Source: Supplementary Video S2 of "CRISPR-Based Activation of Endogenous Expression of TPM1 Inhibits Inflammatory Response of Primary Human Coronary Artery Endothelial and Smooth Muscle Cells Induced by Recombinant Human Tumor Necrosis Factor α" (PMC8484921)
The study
The authors treat cultured primary human coronary artery endothelial cells (pHCAECs) with recombinant human TNFα, an inflammatory cytokine made in HEK293 cells, and examine actin organisation, cell junctions, adhesion and migration. They also test what changing expression of the tropomyosin gene TPM1 does; that is not part of this movie.

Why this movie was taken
It is the wound healing assay, one of several migration tests. Cells were grown to confluence in the two wells of a culture insert; the insert was then removed, leaving a cell-free gap between two cell sheets. Upper panel (CTRL): complete medium without TNFα. Lower panel: the same medium with 100 ng/ml TNFα. Phase contrast, 10x objective, no fluorescent marker. One image every 10 min for 24 h (144 frames; no clock printed). No scale bar is visible in the frames shown.

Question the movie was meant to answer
How do the cells at and behind the gap edges move and change shape over time, and does this differ between control and TNFα-treated cells?

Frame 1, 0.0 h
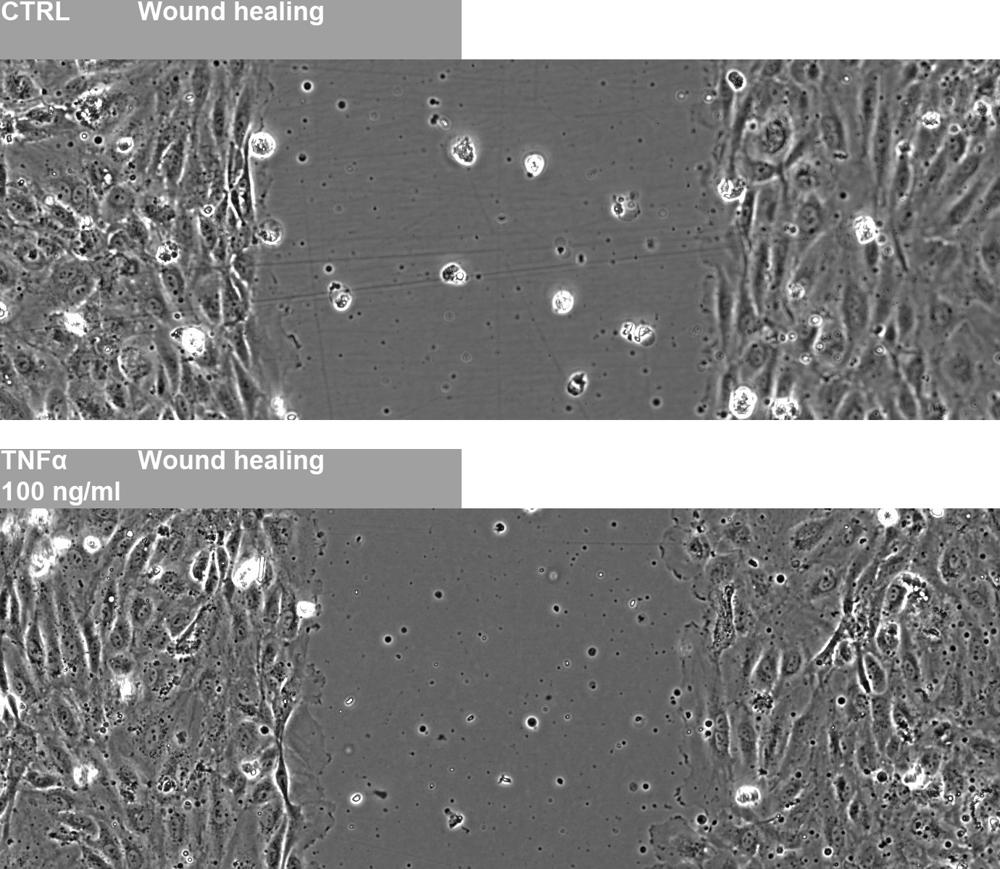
Human coronary artery endothelial cells form the lining that separates blood from the artery wall. In culture they make a one-cell-thick sheet, joined by VE-cadherin junctions that are anchored to actin and gripping the substrate through focal adhesions. When a sheet gains a free edge, border cells typically push out lamellipodia by Rac- and Arp2/3-driven actin assembly, and followers are drawn along through their junctions. In other endothelial work, TNFα acting mainly through TNFR1 activates NF-κB, builds stress fibres and loosens junctions, so it could either free cells to move or weaken their coordination. The movie tests which.

Both sheets are still crowded, and the gaps hold no spread cells. Many control border cells lie slender and parallel to the edge, probably shaped by the insert wall, with only faint, narrow lamellae. Several TNFα border cells already extend broad, thin, ruffled lamellipodia, so spreading has begun there; whether this reflects the cytokine or a longer delay before imaging cannot be told from one frame. The TNFα gap also starts somewhat narrower, so edge advance will be a fairer comparison than closure. Rounded, phase-bright cells, several in the control gap, are probably detached or dying, though some could be loosely attached survivors.

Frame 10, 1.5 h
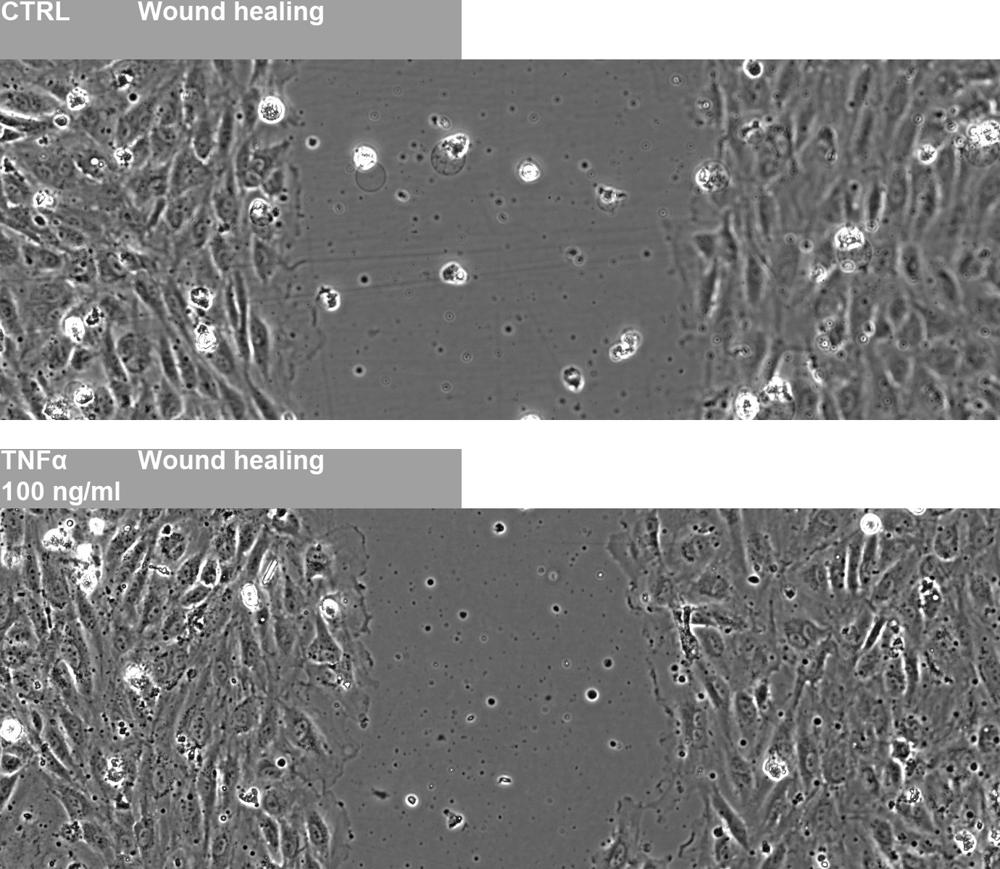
Both sheets have moved from local spreading to edge advance, with border cells using thin lamellipodia to grip new substrate and cell bodies starting to follow. Control cells have caught up in behaviour: the slender cells along the edge have flattened, and broad, faint lamellae now reach into the gap. This fits release from crowding, with actin assembly pushing the front and new adhesions holding it.

In TNFα, nuclei near the edge have also shifted forward, and the very thin cell lying along one border has lost that shape. One cell on the opposite side now sits ahead of its neighbours, a possible leader, making that front uneven. The TNFα lamellae have already covered roughly a fifth of their gap, more than control appears to have done. That lead fits the spreading already under way at the start, and the soft control focus may hide thin lamellae, so it cannot be put down to a faster response to the cytokine.

Most rounded cells in the control gap stay fixed, though one or two have come loose and shifted. Some swell large clear membrane balloons, supporting death with loss of osmotic control over slow respreading.

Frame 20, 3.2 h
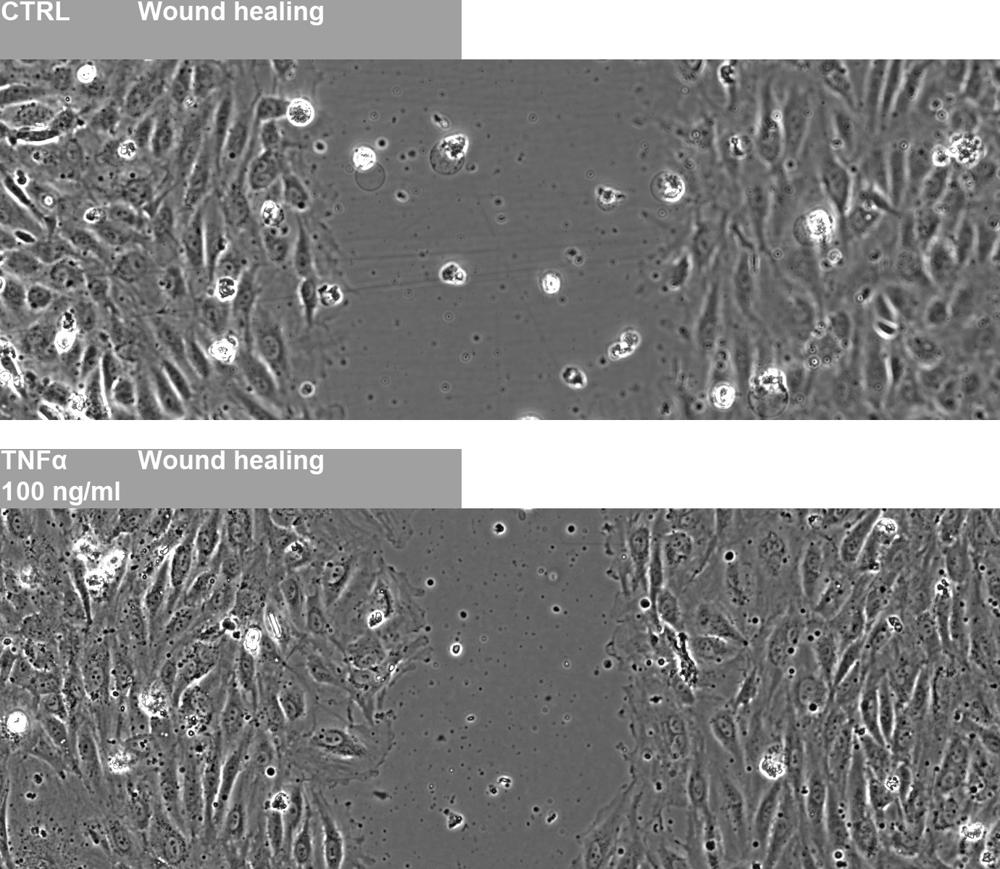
Both sheets have moved from edge spreading to migration that also involves cells behind the front. In control, border nuclei and followers move into the gap together, many still lying along the edge. Rounded bodies on the right sheet, some well behind the border, are carried gapward with it, suggesting that cells beneath them are moving too. Junctional pulling and release from crowding could both draw them forward.

The left TNFα front has become more irregular. Its upper border cells advance fastest, showing wide, jagged lamellae with notches between them, and one cell below has turned from oblique to facing the gap. This suggests stronger front-rear polarity and perhaps looser coordination, though junctions are not labelled. The right TNFα border advances less and unevenly, barely moving in its upper part, so local variation rivals any cytokine effect.

Most rounded cells in the control gap still sit where they were and none respreads; one jumps late, so it was barely attached.

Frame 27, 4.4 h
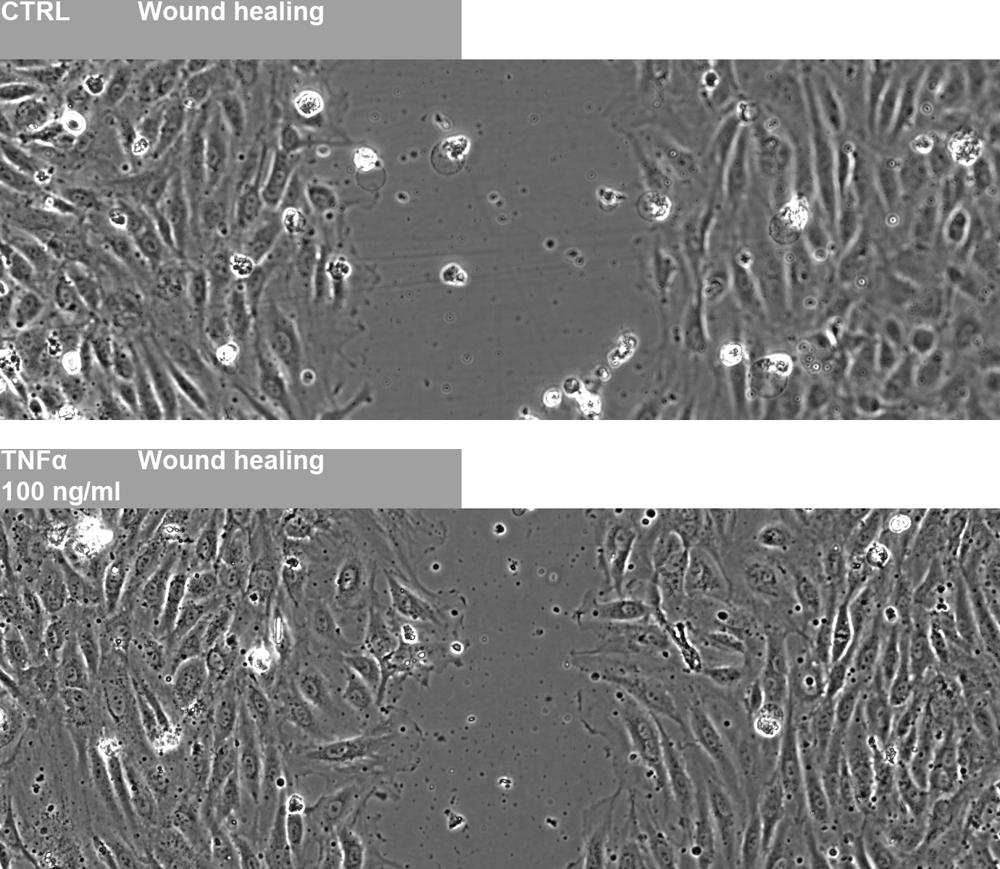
The clearest change is front-rear polarisation in the TNFα sheet. On the right border, which I described as lagging, cells in the upper and middle parts have turned from lying along the edge to pointing into the gap, and their tapered or fan-shaped lamellae now reach well ahead of the old margin. On the left, one broad border cell has narrowed into a spindle facing the gap, and another above it has stretched gapward. Probably the lamellipodium now persists at one end while actomyosin narrows the body and pulls the rear; TNFα-built stress fibres could strengthen this, but actin is unlabelled.

Control cells advance too, with a broad lamella high on the right border and a thin process low on the left. Yet most bodies still lie parallel to the edge, so this front moves more sideways-on. Weaker lateral junctions could explain the TNFα cells' freer turning, as could their head start. About a third of the TNFα gap remains open against more than half of the wider control gap. Since 1.5 h, however, both have narrowed by similar amounts, as far as the soft control focus allows, so the head start accounts for much of the lead. The right TNFα border's catch-up also suggests its slow start was local timing, not a fixed defect.

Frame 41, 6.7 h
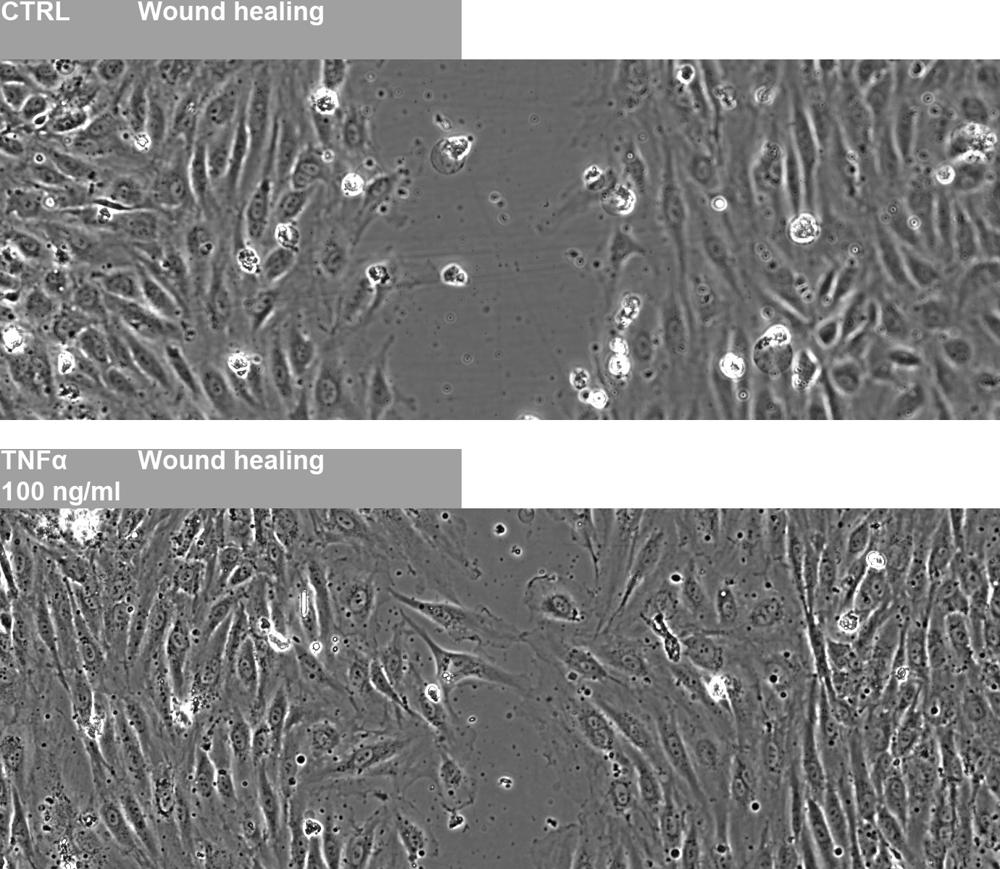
Individual TNFα border cells are now outrunning their neighbours, so this front is breaking into single-cell advances. On the upper right border, the pointed leading cell compacts at about 5.5-5.9 h, then appears separated from the sheet by 6.7 h and spreads a broad, rounded lamella. Its rear probably let go of its neighbours, though thin connections could be missed. Opposite, two left border cells stretch into long spindles with narrow trailing tails. Their fronts pull ahead faster than their rears release, and one tip almost reaches the other sheet. Loosened junctions plus strong contractility would fit, as would ordinary leader behaviour. Lower down, the TNFα gap remains wide, so the lead is local.

Control fronts also advance but stay more even, with most right-hand bodies still parallel to the edge. One border cell there moves gapward and becomes triangular, so control cells can also repolarise. The rounded clump beside it shifts and rearranges without respreading, perhaps nudged by the approaching border.

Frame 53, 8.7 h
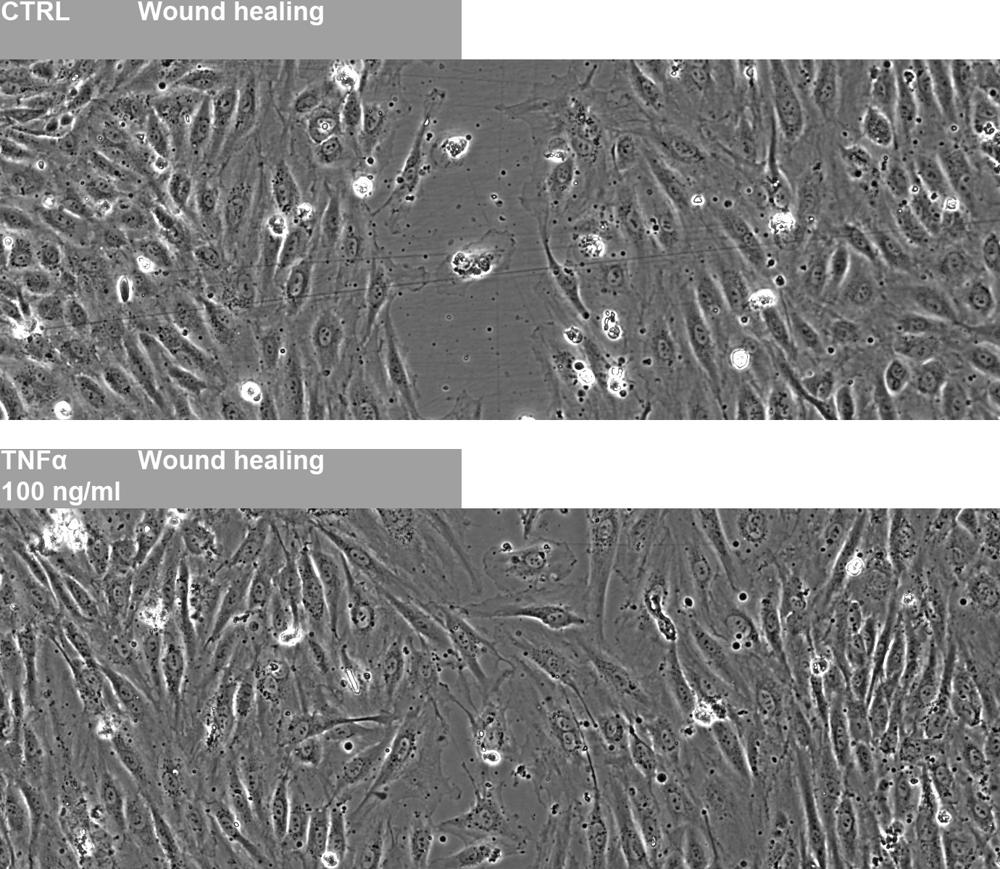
The two TNFα fronts have met through their outrunning cells, splitting the gap into pockets instead of closing it evenly. Contact comes early, at about 7.0-7.2 h: a cell leaves the right border and moves into the gap, where it meets the tip of the upper left spindle and comes to lie crosswise at the bridge. Both cells then barely advance, as expected from contact inhibition of locomotion, though crowding could also stall them. Elongated followers line up behind the left spindle, so its lead was not purely solitary; shared guidance or retained junctions could explain the file. The separated cell above remains spread and apart. Lower down, broad ruffled lamellae are filling the remaining space.

Control cells narrow their gap too, without bridging. The triangular border cell appears to have stretched along the edge, so its gapward polarity was brief, while one left border cell has become a spindle partly free of neighbours. Another left border cell, carrying a rounded body, reaches out and lets go of the sheet at about 7.2-7.5 h. With thin lamellae around it, this cell crawls alone into the gap and draws its load against a second rounded body that had sat there unmoved, and the pair then travels with it. Single-cell escape is therefore not confined to TNFα.

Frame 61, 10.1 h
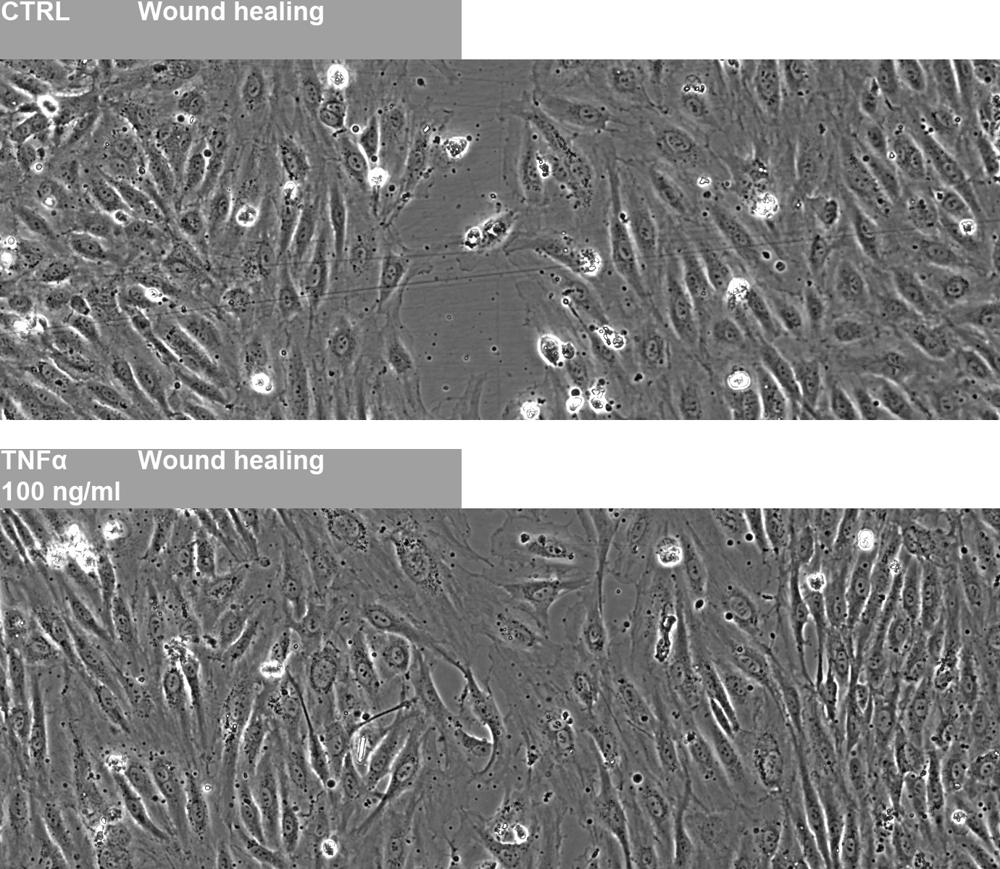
The TNFα sheets have moved from bridging to filling the space between bridges. The crosswise cell has flattened into a broader shape with several processes, and followers on the left have turned along the gap, where slender, curved bodies now border a small opening. Below, thin lamellae cover most of the pocket, and one cell travels along the gap carrying bright debris. With little free substrate ahead, contact probably redirects protrusion sideways; TNFα need not be the cause. The isolated upper cell narrows but stays apart.

The control gap remains open, yet a cell already divides well behind its right border: it draws in to a bright-edged oval with a dark bar at 8.9 h, is two bodies at 9.1 h and has flattened by 9.2 h. The rounding, bar and paired daughters fit mitosis, so proliferation overlaps with closure instead of waiting for it. One right border cell sends a long process gapward from about 9.4 h, bright material at its rear, while the neighbouring spindle pulls in its thin upper process. Lower down, a border cell rounds abruptly at 10.1 h; mitosis, detachment or death are all possible.

The mid-gap cell with its two debris lumps lengthens and tapers, as expected of a living, crawling cell.

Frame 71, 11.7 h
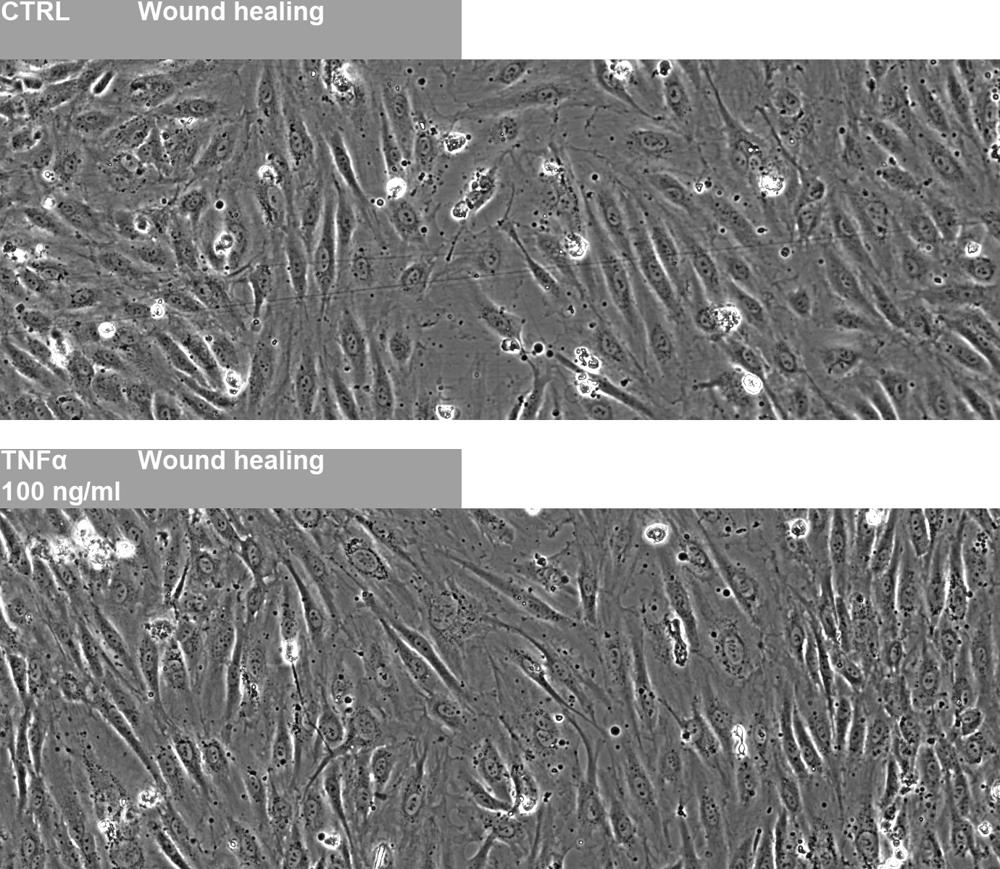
The control fronts have now begun to meet through individual cells, as the TNFα fronts did more than three hours earlier. Between about 10.6 and 11.4 h, lamellae and thin processes cross the middle of the gap, and by 11.7 h cell bodies occupy it, leaving a bare pocket below. Long right-border bodies still lie in a row behind. Bridging is therefore not specific to TNFα; its earlier timing could reflect the narrower starting gap.

The mid-gap cell extends processes from both ends and helps span the space, still laden with debris. The border cell that rounded at 10.1 h was in mitosis: it holds two bodies within one bright rim at 10.2 h, separates into a pair at 10.4 h, and both daughters are flat and spread at the border by 10.6 h. A front cell can thus let go, divide and regain its grip in about half an hour while the front keeps moving, and its daughters add cells exactly where cover is needed.

The TNFα sheets have closed their small opening by about 10.6 h. Slender cells now line up obliquely across the former gap, so movement has shifted from invasion to rearrangement. Contact guidance between neighbours probably aligns them, and stress fibres may help keep them elongated.

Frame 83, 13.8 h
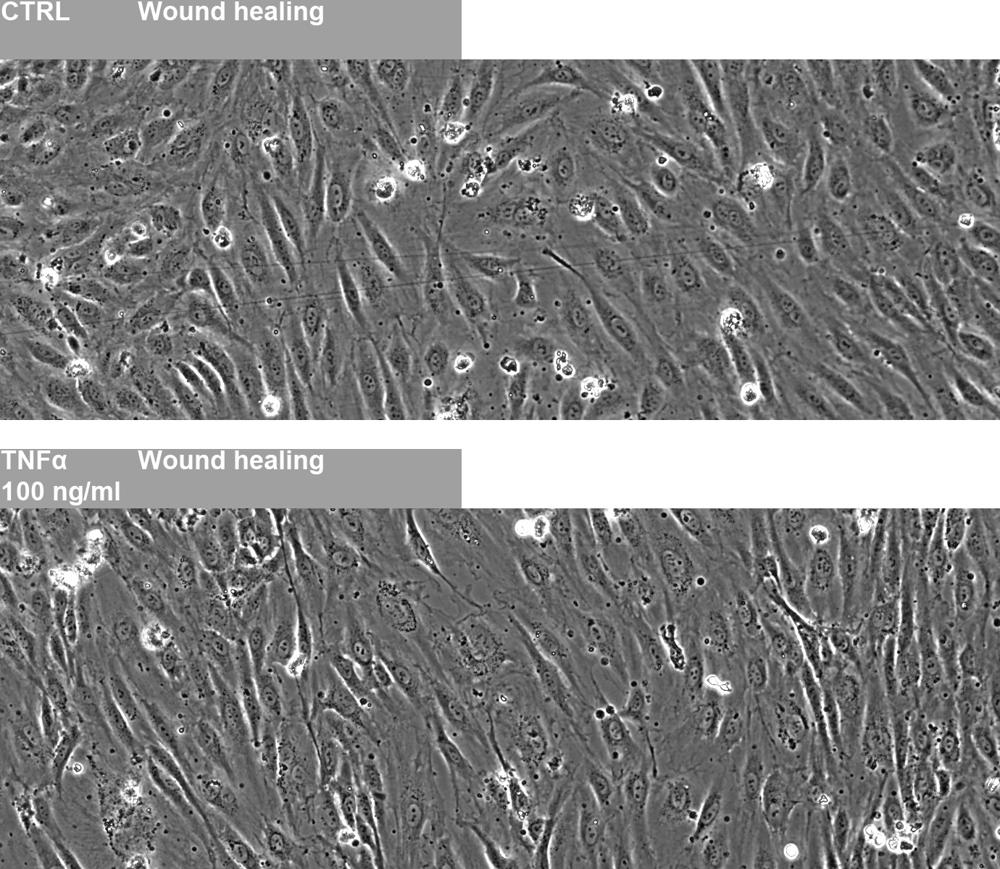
The control sheets have moved from bridging to filling the gap, about three hours after TNFα reached this stage. Cells and thin lamellae enter the lower pocket mainly by 12.8 h, and no broad bare area is obvious at 13.8 h, though phase contrast cannot prove every junction has sealed. Most of the long right-border bodies that lay in a row have become shorter, flatter and more widely spaced. Relief from crowding probably lets them spread, so their slender shape was not fixed. Cells at the seam now point in mixed directions, as expected where two fronts meet.

TNFα cells keep moving without a free edge. Two large, granular cells travel in one direction along the former gap while bright debris, probably carried by a cell, moves the opposite way after about 12.4 h. Neighbours therefore seem to slide past one another, remodelling contacts as they go. Weaker junctions could favour this, but control cells rearrange too. TNFα cells remain longer and more aligned, especially on the right, where narrow bodies form dense parallel files.

